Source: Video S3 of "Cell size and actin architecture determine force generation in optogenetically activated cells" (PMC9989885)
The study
The authors use blue light to activate RhoA, a regulator of actomyosin contraction, in single NIH 3T3 fibroblasts on adhesive micropatterns, and measure the forces cells exert on a soft gel. The cells stably express CIBN-GFP-CAAX and optoGEF-RhoA (CRY2/CIBN system controlling ArhGEF11).

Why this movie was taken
It shows a traction map for a cell on a disc-shaped fibronectin pattern on a 4.47 kPa polyacrylamide gel with fluorescent beads. The cell itself is not imaged; traction is computed from bead displacements. Colours presumably show stress magnitude (dark blue lowest; no colour bar) and white arrows local traction vectors. The text cites it with single 100 ms pulses, but the label and length suggest a series of pulses (the paper uses 10 to 200 ms); pulse times are not marked and disc size is not stated. Printed clock 00:00:00 to 01:31:15, about 15 s per frame. Scale bar 10 µm.

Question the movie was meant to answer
Does the traction pattern under the cell change during the light-stimulation sequence, and if so where, when and by how much?

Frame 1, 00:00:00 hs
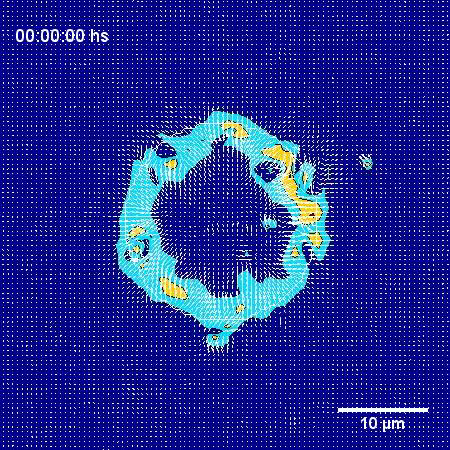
The fibroblast is already pulling on its substrate, carrying a resting contractile load that the light sequence will presumably challenge. We do not see the cell itself, only the stress it transmits to the gel. Myosin II tensions actin bundles, which end at integrin adhesions on the fibronectin disc, and these drag the soft gel and its beads. In adherent cells generally, RhoA sets this tension through ROCK, which raises myosin light-chain phosphorylation, and through formins, which build actin. Here blue light should make CRY2 bind CIBN at the plasma membrane, bringing the ArhGEF11 domain to RhoA. In epithelial cells the same pair was recruited within 10 s and came apart in about 5 min in the dark [PMC5309899], so each pulse should be transient.

At time zero, traction forms a closed ring about 23 µm across with a weakly loaded centre. The vectors run radially, as expected if peripheral adhesions pull inward against one another across a round cell. The load is uneven: the highest stress forms a nearly continuous arc along one flank, with only scattered patches elsewhere, probably where adhesions and stress fibres are denser. Tiny swirls and the isolated spot beyond the cell are more likely bead-tracking errors than adhesions. No light label is printed here, so this frame serves as the resting baseline.

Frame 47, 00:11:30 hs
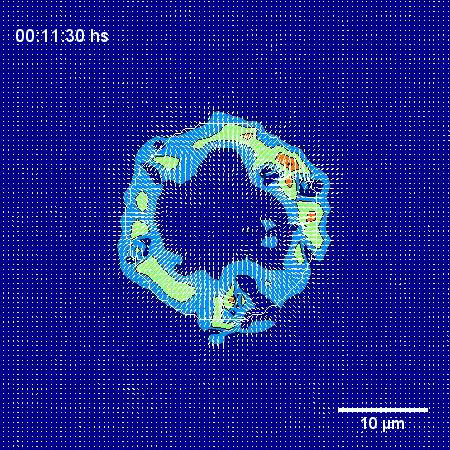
The fibroblast gives its first light response here, a modest rise in contractility that is already fading. Until 10:00 it holds its resting ring and only moves load around it. A small patch opposite the most loaded arc becomes a longer band by about 2 min, and the loaded area (gel above the first displayed stress step) swells twice by 10–20%, near 3:00 and 6:30, without light. Opposing bands make mechanical sense, because tractions under an isolated cell must balance. These slow swings fit spontaneous actomyosin and adhesion turnover.

"LIGHT ON" appears at 10:00 with no cell-wide change. One frame later, at 10:15, inward pull spreads from the rim, bands lengthen along the upper edge, the left rim and the opposite lower flank, and a higher stress level appears. The loaded area rises from about 245 to 323 µm². In the matching force movie of this cell, the long axis drawn through the forces lengthens by about a fifth in the same frame. That fits recruited ArhGEF11 activating RhoA, so that myosin pulls harder on existing adhesions, since the outer diameter barely changes.

The label goes off after 11:00, and by 11:30 the loaded area is down to about 274 µm², with small peaks left on the most loaded flank. The swirl at the lower edge, which also came and went before the light, fits bead-tracking errors.

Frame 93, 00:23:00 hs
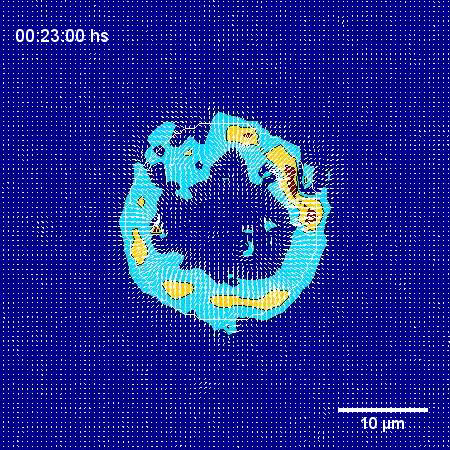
The fibroblast finishes relaxing from the first pulse, then contracts again, a little more strongly, to a second. The loaded area is back to its starting size by about 14:45. High-stress cores on the most loaded flank disappear by about 16:00 and a lower-right band shrinks, after which the cell only exchanges load around its ring. This return over about five minutes fits CRY2 leaving CIBN, RhoA switching off and myosin being dephosphorylated.

"LIGHT ON" returns at 20:15, with only small local gains. At 20:30 the loaded zone spreads inward, from about 240 to 333 µm², and higher-stress bands lengthen on the most loaded flank, along the neighbouring upper edge and on the opposite lower flank. The force axis of the matching movie lengthens by nearly 30%. Two rises, each one frame after a label, make a light response much more likely than spontaneous drift. Outer diameter again barely changes, so existing adhesions probably carry the extra pull. Pits appear inside the rim at the same time, probably where large displacements defeat bead tracking, so the peaks are less certain than the rise.

By 23:00 most of the rise has receded. Stress stays focused on the most loaded flank, with a new band along the lower edge, while the upper-left rim becomes patchy, perhaps through temporary unloading or poor tracking.

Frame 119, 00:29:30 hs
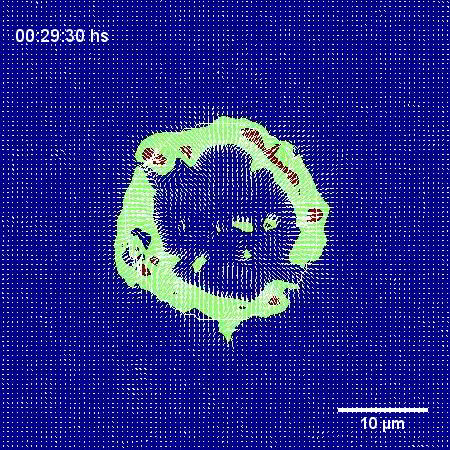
The fibroblast completes its relaxation from the second pulse early in this interval, and its resting load then drifts somewhat lower while the ring stays anchored. The loaded area is within a tenth of the rise above its pre-pulse size by about 24:00, under four minutes after the pulse. That fits CRY2 releasing CIBN, RhoA inactivating and myosin light chain being dephosphorylated. The later fall, to about 206 µm² at 29:30, has no pulse decay left to explain it and is more likely spontaneous.

Unloading is uneven. The lower-edge bands shrink to spots by about 26:00, while the small top-stress cores on the most loaded flank flicker and are last seen near 29:15. Moderate tension spreads along the upper rim around 26:15 to 27:15, then breaks up. The lower-right ring thins and drops below the displayed threshold. Inward vectors persist there, so its adhesions are probably weakened rather than lost. At 29:30 the map needs one fewer stress level, which reflects lower peaks rather than a second rise, because the outline of the ring is continuous across the change. The pitted left flank has chaotic vectors and is probably a tracking error. The upper-left rim fills in again, so no adhesions were lastingly lost there.

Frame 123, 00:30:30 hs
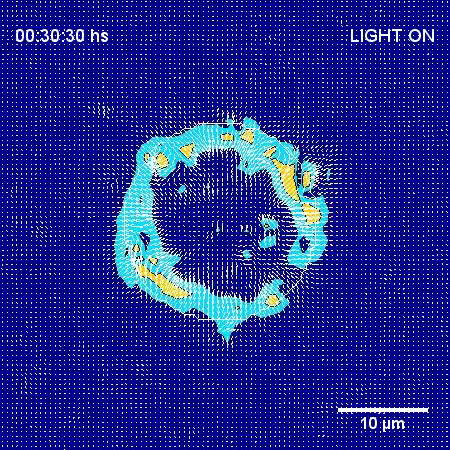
The fibroblast receives its third marked pulse here, 10.25 min after the second, but at most shows the start of a response. The ring keeps its diameter and inward pull, its loaded area is at the pre-pulse level, and the weakly stressed gap in its lower-right rim stays open. The clearest change is opposite the most loaded flank. A small high-stress patch appears there at 29:45, persists, then lengthens into a band in this first "LIGHT ON" frame. Bands lengthened here at the earlier pulses too, so stress fibres spanning the two flanks may be re-tensioned first, possibly by fast RhoA–ROCK signalling. However, the patch began before the printed pulse, so spontaneous fluctuation remains plausible. The most loaded flank mostly flickers, and its detached spot is probably a tracking error.

The quiet frame is itself consistent with the earlier pulses, which showed no cell-wide rise until one frame after the label. In other cells CRY2 is recruited within 10 s and traction changes within tens of seconds [PMC5309899], so a 15 s lag is reasonable.

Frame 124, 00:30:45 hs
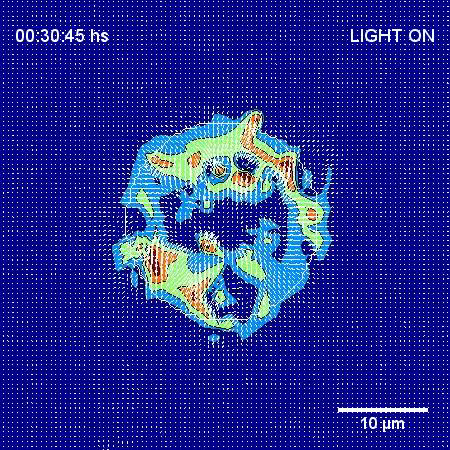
The fibroblast contracts more strongly to the third pulse than to either earlier one, although the map exaggerates the peaks. Within 15 s, traction spreads inward from the rim, the loaded area rises from about 220 to 343 µm², and the gap in the lower-right rim refills with inward pull. The most loaded flank, the upper edge and the opposite lower-left side all gain high-stress cores. In the matching force movie the long axis of the forces lengthens by nearly half, against a fifth and under a third before. Strengthening at opposed sites, with little change in outer diameter, fits RhoA-activated myosin pulling harder through existing adhesions. A larger response to a third pulse would follow from a longer flash, but pulse lengths are not printed.

CRY2 can recruit ArhGEF11 within seconds, and the two earlier responses were just as abrupt. New pits and isolated peaks inside the ring, with vectors converging or swirling around them, look like bead-tracking failures, probably from the sudden displacement. The notch in the left rim may be another, rather than adhesion loss. Inward spread also accompanied the first two pulses and then decayed over minutes in the dark, which argues against a purely light-linked imaging error.

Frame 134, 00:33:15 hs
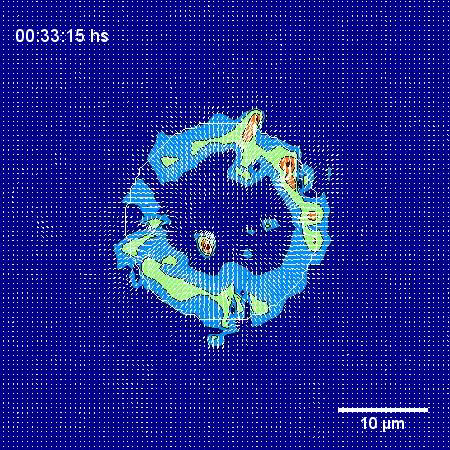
The fibroblast holds its raised tension for about a minute, then relaxes within the next two, as expected of a brief RhoA pulse. Traction stays near its 30:45 level until 31:30, while "LIGHT ON" is displayed, then declines in steps; by 33:15 about two-thirds of the rise is gone. The flank opposite the most loaded one loses its high-stress cores by 33:15, whereas the most loaded flank keeps small ones, perhaps because its resting adhesions and stress fibres are stronger. Inward-spread load retreats to the rim, probably as RhoA inactivates and myosin light chain is dephosphorylated. Return is incomplete: the lower-right gap stays filled, while the left rim has breaks.

This gradual decay, outlasting the label, supports real contraction and gel recoil over a purely light-linked artefact. Most interior pits fade with the load, so large bead displacements may have caused tracking failures. The isolated peak inside the ring persists at one place and is probably an error.

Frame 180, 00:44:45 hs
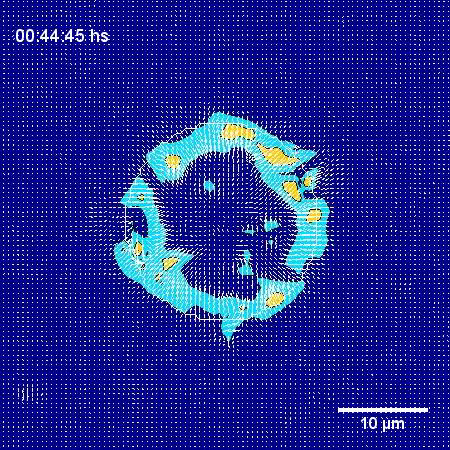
The fibroblast finishes relaxing from the third pulse and settles near, or slightly below, its pre-pulse tension, with no sign of lasting reinforcement. Most of the unloading is done by 35:15, when the inward-spread traction has withdrawn to the rim. A slower phase follows: the last high-stress core, on the most loaded flank, shrinks and is gone by 39:00, and the opposite band eventually breaks into small spots. This fits RhoA switching off first, with myosin dephosphorylation and stress-fibre remodelling probably setting the slower tail.

From 39:00 the load mainly shifts between sites. The most loaded flank briefly regains a longer band near 42:45, the lower-right rim gains a patch, and the gap above it reopens by 44:45. Without another light label, no further cell-wide rise stands out from this turnover. The ring keeps its diameter and inward pull, so its adhesions probably persist at lower load; the swirling left-rim notch still suggests poor tracking. The isolated peak inside the ring is gone by 33:45, favouring a transient tracking error.

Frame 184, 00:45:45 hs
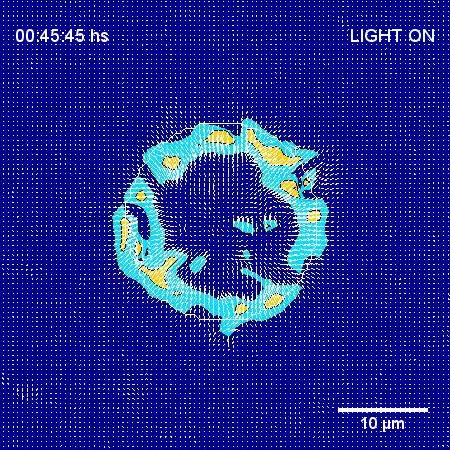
The fibroblast receives its fourth marked pulse here, about 15 min after the third, while still near resting tension, and no cell-wide contraction is visible yet. The clearest gain is again opposite the most loaded flank, where separate stress spots merge into a branched band in the "LIGHT ON" frame. Lengthening here accompanied the earlier pulses, so this site may respond early, perhaps because its stress fibres are readily re-tensioned as RhoA–ROCK activates myosin. But spots there were already rearranging at 45:15, before the label, so spontaneous fluctuation remains likely.

The most loaded flank does not strengthen with it: its high-stress arc was longest at 45:15 and is broken again now. The lower-right gap closes and reopens beforehand, which fits baseline turnover. The left rim gains a loaded outer strip within 15 s, well before the label and around a poorly tracked notch, so it is probably a tracking error. At all three earlier pulses the large rise also came only after the first labelled frame.

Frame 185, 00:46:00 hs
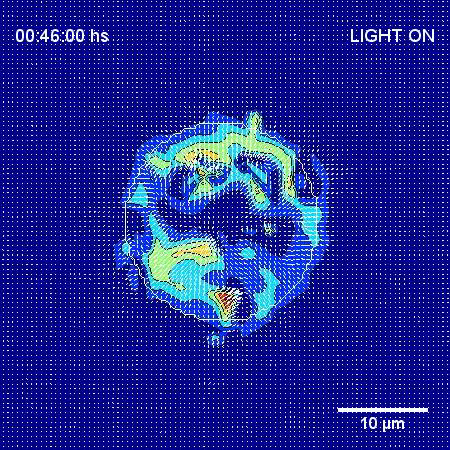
The fibroblast begins a strong contraction to the fourth pulse here, one frame after the label appears, as at the earlier pulses. Inward pull now extends from the rim toward the centre, and high-stress zones build on the most loaded flank, along the upper edge and on the opposite lower-left flank. The loaded area jumps from about 214 to 364 µm², and the force axis of the matching movie lengthens by about 70%, so this response is larger than that to the third pulse. This fits recruited ArhGEF11 activating RhoA, so myosin pulls harder across the cell through existing adhesions. Traction outside the cell stays near zero, which argues against a whole-field shift or focus change.

The true peak is uncertain. The highest stress, at the lower edge, fans out beside a pit, and the vectors under the upper edge converge on a star-shaped spot, so both are probably tracking failures where beads moved far. The left rim loses its outer strip, consistent with a tracking error there. The most loaded flank strengthens too, but by less than the upper edge and lower-left side.

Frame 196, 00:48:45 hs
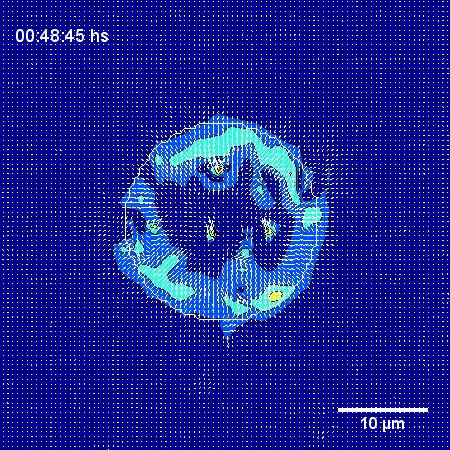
The fibroblast holds its fourth contraction for over a minute, then relaxes within the next two, much as after the third pulse. Traction stays high to 47:15, shortly after "LIGHT ON" disappears. At 47:30 the palette rescales, so the apparent brightening is not a second rise; the loaded area is already starting to shrink. By 48:45 about two-thirds of the rise is gone, inward-spread load has withdrawn to the rim, and the most loaded flank and its opposite have lost their cores but keep moderate bands.

In epithelial cells with this tool, optoGEF-RhoA left the membrane over about five minutes [PMC5309899], so this somewhat faster unloading probably also needs RhoGAPs and myosin phosphatase, with the elastic gel recoiling as tension falls. The inward-pulling ring keeps its diameter, so adhesions probably persist. A small lower-right core, present from 48:15, may be local tension.

The lower-edge peak gives way to a pit by 47:30 while both flanks stay loaded, supporting tracking error; the isolated central peaks at 48:45 probably are too.

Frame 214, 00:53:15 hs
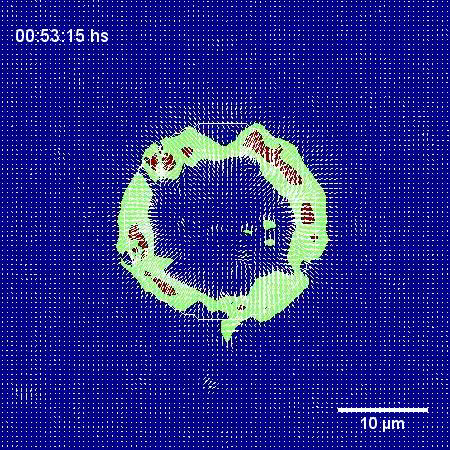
The fibroblast finishes most of its relaxation from the fourth pulse and returns close to resting tension, again without lasting reinforcement. The last inward-spread load withdraws to the rim by about 50:15. A slower tail follows: the band along the upper edge splits by 51:00, and the opposite lower-left band shrinks through 51:45. The most loaded flank keeps the longest high-stress band throughout, probably because its adhesions and stress fibres are strongest at rest. The palette rescales at 49:30 and again at 53:15, the second time with one fewer stress level, so the stronger contrast is not renewed contraction.

A fast then slow decay also followed the third pulse, which fits RhoA shutting off before myosin and stress fibres fully relax. The lower-right band lasts to 52:30, supporting real local tension, then drops below the displayed step. The ring still pulls inward at nearly unchanged diameter, so its adhesions probably persist. The new upper-left and left-rim patches surround swirling vectors and may be tracking errors; the central peak's disappearance supports the same reading there.

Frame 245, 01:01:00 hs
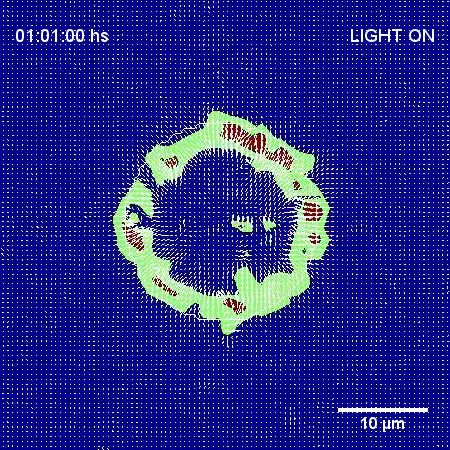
The fibroblast stays near its resting tension for almost eight minutes, moving load around the ring, and then receives its fifth marked pulse, about 15 min after the fourth. In the "LIGHT ON" frame it shows no cell-wide contraction: load has not spread inward. All four earlier responses also appeared only one frame later.

Beforehand, the most loaded flank's band breaks up by 54:30, and tension builds along the neighbouring upper edge, closing a notch there and peaking as a long arc near 57:00 before shortening. The opposite lower-left band disappears, then returns by 58:30, while the lower-right gap opens and closes. These slow exchanges without light fit spontaneous actomyosin and adhesion turnover, with inward pull still balanced around the rim. Palette changes, apparently set by tiny peaks, do not indicate cell-wide strengthening. The pit inside the most loaded flank at 57:00–58:30 and the recurring central spots are probably tracking errors. The upper-left patch becomes a coherent band by about 55:15, so some of its tension was probably real.

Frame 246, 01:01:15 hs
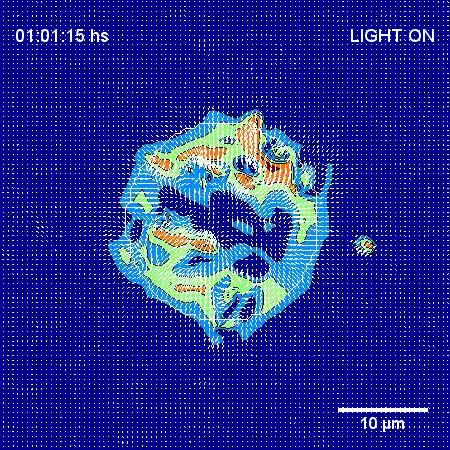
The fibroblast begins its fifth light-evoked contraction here, again one frame after the label appears. Within 15 s, inward pull spreads from the rim toward the centre and the loaded area rises from about 202 to 367 µm², matching the fourth response; two added stress levels suggest higher peaks. The rise is uneven: it is strongest along the upper edge and its junction with the most loaded flank, with an opposing gain on the lower-left side, whereas the rest of that flank gains less. Opposed strengthening at nearly unchanged diameter fits RhoA-activated myosin pulling harder on existing adhesions. The same delay after all four earlier pulses suggests the CRY2–CIBN and RhoA machinery recovers between them, without obvious desensitisation.

The true peak is uncertain because the highest stress borders a swirling pit. The lower-edge core has become another pit, and the lower-left band lies several micrometres inside the rim among distorted vectors, so tracking failure probably contributes to both. The isolated spot outside the cell is probably an error too.

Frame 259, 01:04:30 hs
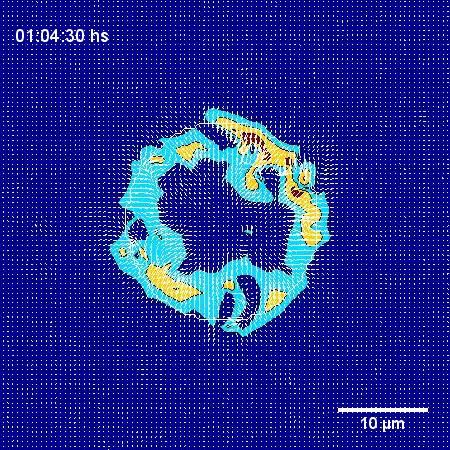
The fibroblast holds its fifth contraction for over a minute, then relaxes, much as after the third and fourth pulses. Opposing pulls along the upper edge and lower-left rim persist to 01:02:30, after "LIGHT ON" has gone. The extra stress levels seen from 01:01:30 sit mostly beside pits and converging vectors, so they are weak evidence of further strengthening; the loaded area stays level at about 367 µm².

Unloading is clearest from 01:02:45 onward. The lower-left band drops a step first, at 01:03:00, inward-spread load withdraws toward the rim, and the upper-edge junction keeps its cores longest. This fits RhoA inactivation followed by myosin dephosphorylation and elastic gel recoil. By 01:04:30 the loaded area is down to about 267 µm² and the vivid ring needs fewer levels, so it is not stronger. The most loaded flank meanwhile regains a moderate band, perhaps as load returns to its resting adhesions. The spot outside the cell is gone, supporting tracking error. The lower-left gain was probably partly real, since its rim band persists for more than a minute; its inner strip breaks into isolated, error-like spots.

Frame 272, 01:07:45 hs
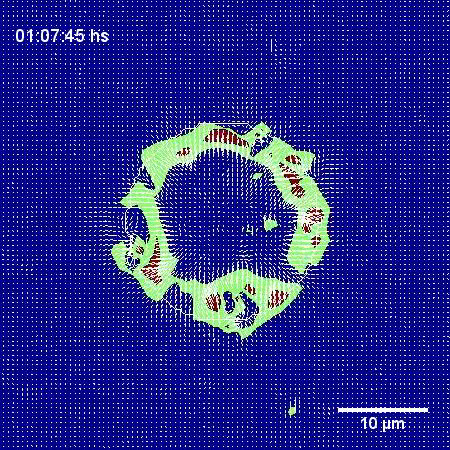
The fibroblast goes through the slower tail of its fifth relaxation, approaching resting tension without a sign of lasting reinforcement. The top-stress cores at the upper-edge junction shrink to specks by 01:05:30 and are essentially gone by 01:06:00. The inward-spread load beneath them withdraws by about 01:06:45, leaving the upper edge separated from the most loaded flank. That flank's band also breaks into spots, so the load it regained at 01:04:30 was not retained. At 01:07:45 the palette needs one fewer level, so the bolder ring is not renewed contraction. A fast then slow decay followed the last two pulses too, which fits RhoA switching off before myosin and stress fibres fully relax.

Unloading is uneven. The lower-left band shrinks to a spot by 01:05:00 and the rim there later drops below the displayed step, while tension reappears slightly further up the left rim. Inward vectors persist across the gap, so its adhesions probably remain at lower load. A new arc closes the upper-edge notch, probably ordinary turnover. The lower-edge and left-rim pits, the spots near the centre and the isolated one outside the cell are probably tracking errors.

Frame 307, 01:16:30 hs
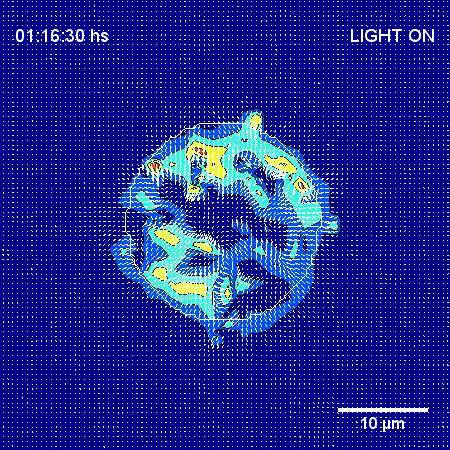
The fibroblast is in its sixth light-evoked contraction, about 15 min after the fifth. "LIGHT ON" appears at 01:16:15, with the cell still near resting tension. One frame later, at 01:16:30, inward pull has spread well inside the rim, and the loaded area has jumped from about 210 to 341 µm², with several higher stress levels added. The force axis of the matching movie is nearly 80% longer than at rest. That fits ArhGEF11 again activating RhoA, with no obvious loss of responsiveness. The gain is concentrated on the upper edge, the upper part of the most loaded flank and the opposing lower-left side, while the lower-right rim stays weakly loaded.

Beforehand, the cell only exchanged load around its ring: the upper arc shortened after 01:09:15, and the lower-left band faded, lengthened by 01:13:30, then broke up. The gap there refilled by 01:09:15, supporting retained adhesions. The interior strips, pits and spike beyond the upper edge probably include tracking failures, so neither the true peak nor how far tension really spreads inward is certain.

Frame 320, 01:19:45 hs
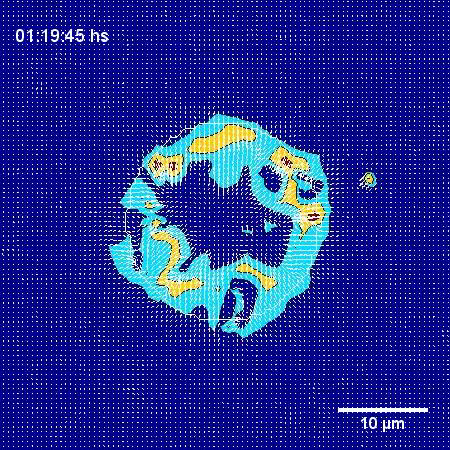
The fibroblast builds its sixth contraction slightly further, holds it until about 01:18:00, then relaxes. By 01:17:00 the top-stress core on the upper edge has enlarged and an opposing core has appeared on the lower-left side, while the most loaded flank gains a longer moderate band. The loaded area reaches about 370 µm² at 01:17:15. Continued build-up over tens of seconds fits RhoA–ROCK progressively activating myosin, although the pits beside these cores make their height uncertain.

Unloading is uneven. The most loaded flank weakens first, around 01:18:00, though partly perhaps through lost tracking, and the upper-edge core is gone by 01:18:45. The lower-left core then falls about two steps within 30 s, if steps are fixed; so abrupt a drop suggests that tracking error inflated it. At 01:19:15 the palette needs one fewer level, so the bolder ring is not a second rise. By 01:19:45 inward-spread load is withdrawing to the rim, probably as RhoA inactivates and the gel recoils, while persistent inward pull suggests adhesions remain. The spike beyond the upper edge vanishes and returns more than once before it is finally gone, supporting tracking error.

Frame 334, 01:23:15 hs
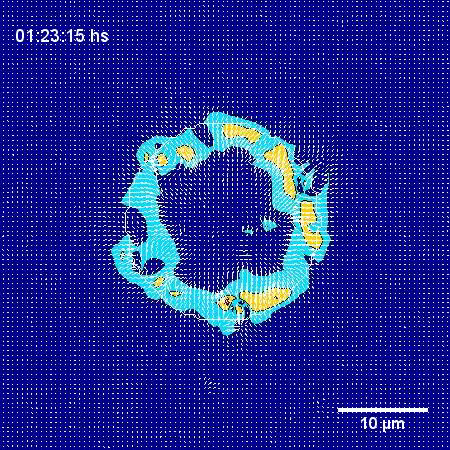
The fibroblast moves into the slower tail of its sixth relaxation and nears resting tension, again without clear lasting reinforcement. Inward-spread load is largely back at the rim by 01:21:00. The small top-stress cores on the upper-left rim are gone by then, and those on the most loaded flank by 01:22:00, consistent with RhoA already off and myosin and stress fibres still relaxing. The tail is longer than before: a little of the rise remains at 01:23:15, seven minutes after the pulse.

Load also changes sites. The lower-left band withdraws outward, then breaks into spots by 01:22:00, while a lower-right band grows from about 01:21:30 and persists, probably through ordinary actomyosin and adhesion turnover. The most loaded flank briefly joins the upper edge in one long arc at 01:22:00, but its interior pits clear at the same time, so recovered bead tracking may explain much of this. The arc has fragmented by 01:23:15.

The bright central spots at 01:21:30 rescale the palette and soon fade, and the spot outside the cell vanishes, so both are probably tracking errors.

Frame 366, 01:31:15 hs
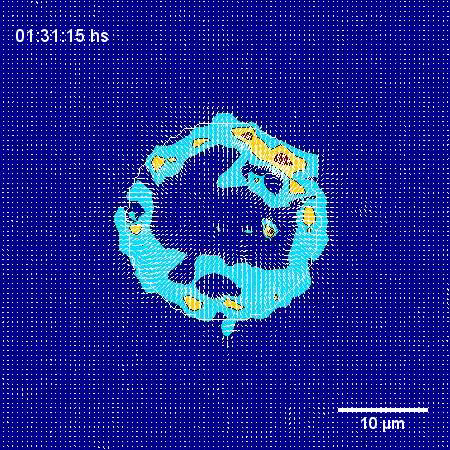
The fibroblast ends the movie near resting tension, exchanging load around its ring without another marked pulse. The lower-right band breaks into spots by 01:26:00, while the lower-left band comes and goes. The most loaded flank's band fragments too, and stress concentrates where it meets the upper edge, with small top-stress cores by 01:30:00 that enlarge slightly by 01:31:15. The loaded area falls to about 204 µm² at 01:28:30, then climbs without light to 244 µm², its size at time zero. Such slow shifts fit spontaneous actomyosin and adhesion turnover. The last inward extensions, along the lower edge and inside the upper-edge junction, surround pits, so poor bead tracking probably contributes. They also show that a small inward spread alone is not proof of a light response.

Across the sequence, six pulses evoke six contractions, each within one frame of the label and each decaying over minutes, with ring diameter nearly unchanged and no lasting reinforcement. The loaded area rises by about 25, 36, 54, 76, 76 and 82% in turn. Longer pulses could explain this grading, but durations are not printed. Without a stress scale, the force gained cannot be given in absolute units.

